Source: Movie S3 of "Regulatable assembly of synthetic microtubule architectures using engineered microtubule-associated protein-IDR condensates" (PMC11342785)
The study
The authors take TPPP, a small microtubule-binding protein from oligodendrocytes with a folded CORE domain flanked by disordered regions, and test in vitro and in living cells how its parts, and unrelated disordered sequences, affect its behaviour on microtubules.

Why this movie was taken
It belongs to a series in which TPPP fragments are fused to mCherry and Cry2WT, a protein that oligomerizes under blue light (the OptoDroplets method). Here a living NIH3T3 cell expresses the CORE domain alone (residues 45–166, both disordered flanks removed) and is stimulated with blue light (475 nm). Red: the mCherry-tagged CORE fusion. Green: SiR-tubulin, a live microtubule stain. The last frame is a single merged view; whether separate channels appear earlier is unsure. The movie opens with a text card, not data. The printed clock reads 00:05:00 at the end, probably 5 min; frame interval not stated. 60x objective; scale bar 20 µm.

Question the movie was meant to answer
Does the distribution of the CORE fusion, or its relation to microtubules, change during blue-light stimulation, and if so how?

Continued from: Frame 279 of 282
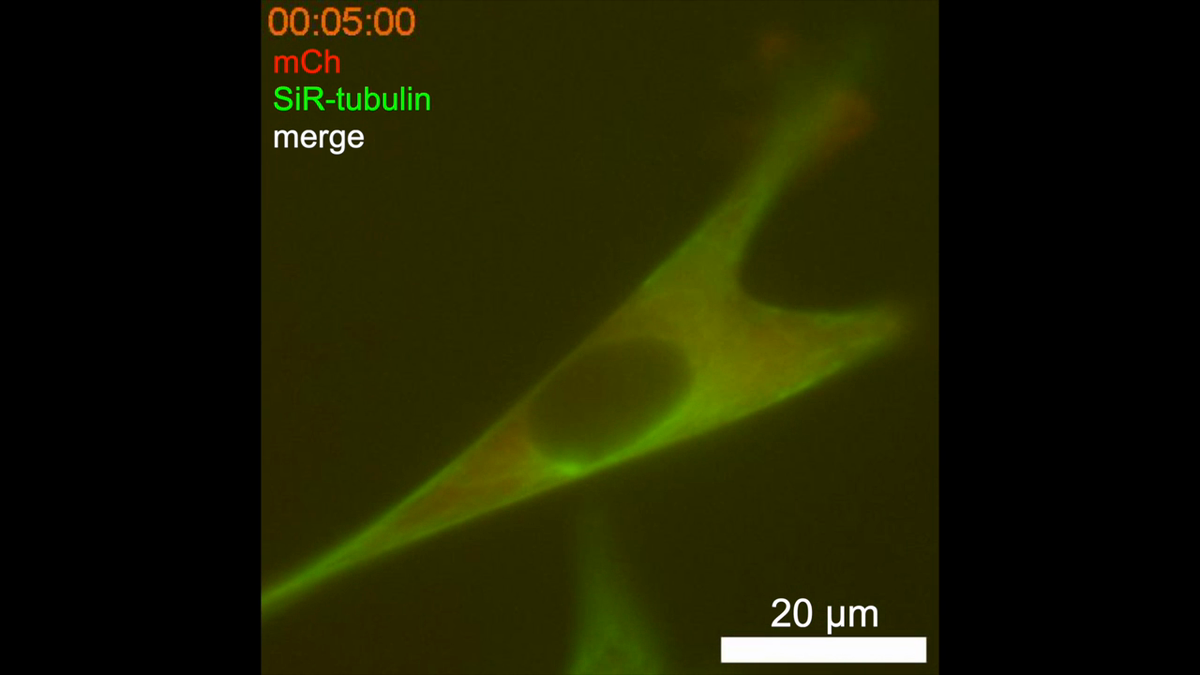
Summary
TPPP binds and bundles microtubules. In other work the binding sites lie mainly in its disordered flanks, and the CORE alone spreads through the cytosol although it can still pair with itself (PMC4542545, PMC5225419). In this NIH3T3 cell only the CORE is present, fused to Cry2, which self-associates in blue light. At 0:00 the fusion fills the cytoplasm smoothly, is largely kept out of the nucleus and does not peak where SiR-tubulin does, so much of it is probably unbound or weakly attached. It stays dispersed in the cell body at 50 s, 2 min 40 s and 5 min, while its signal falls to a little under half, probably through bleaching. The microtubule-rich patch and band beside the nucleus hold their place.

The cell edges do change. The upper process forms a curved mCherry rim by 20 to 30 s, a hook by 50 s, which dissolves soon after, and a new fringe near 4 min, probably ruffles filled with cytosol. One curved patch in that fringe lasts about a minute without growing. The thin corner of the broad end withdraws 2 to 3 µm in the first 50 s, smooths by 2 min 40 s, and the tip draws in further by 5 min, leaving SiR-tubulin lines along the edge. A brief mCherry spot there at 1 min 40 s had gone by about 2 min.

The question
No visible redistribution occurs in the cell body: the CORE fusion forms no puncta and no clear new lines along microtubules during about 5 min of stimulation. Frame 113 gives the baseline, and frames 172, 218 and 279 show the same smooth pool and perinuclear microtubule band. Changes in mCherry at the process tips follow moving edges and do not grow as clusters would. By contrast, in the paper's companion movie full-length TPPP on the same module forms many puncta by its 10 s image and keeps them.

The movie answers clearly for visible clusters in this cell, but only partly for microtubule binding, because blur, bleaching and spill-over from SiR-tubulin could hide small oligomers or a thin coat. The comparison with full-length TPPP supports a role for the flanks, but these are two single cells, and the full-length cell already began with some mCherry enriched near its microtubules; matched expression and light dose are still needed.

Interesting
First, mCherry is about equally strong on both sides of the nucleus, while SiR-tubulin is weaker tailward and peaks in the adjacent perinuclear band. This could mean a mostly soluble CORE filling cytoplasm regardless of microtubule density. I am fairly sure of the pattern and moderately sure of the cause. A soluble volume marker and photobleaching recovery in both regions would test it.

Second, the broad end begins to withdraw its corner within the first 10 s and then retracts, while the upper process keeps remodelling and the tail holds its shape. This could be ordinary polarity change or a response to blue light. The retraction is clear, though its cause is unknown, and there is no record of the edge before the light. Unstimulated cells, cells without Cry2 and an actin marker would separate these.

Third, the perinuclear SiR-tubulin patch stays put and stands out more, from about 1.4 to 1.8 times the cell-body signal over 5 min. It may mark a centrosome-associated array that gathers or keeps microtubules, possibly stabilized by SiR-tubulin itself, or focus may have shifted toward it. I am fairly sure of its persistence but not its identity. Staining for pericentrin and acetylated tubulin, plus nocodazole challenge with and without CORE and dye, would test this.

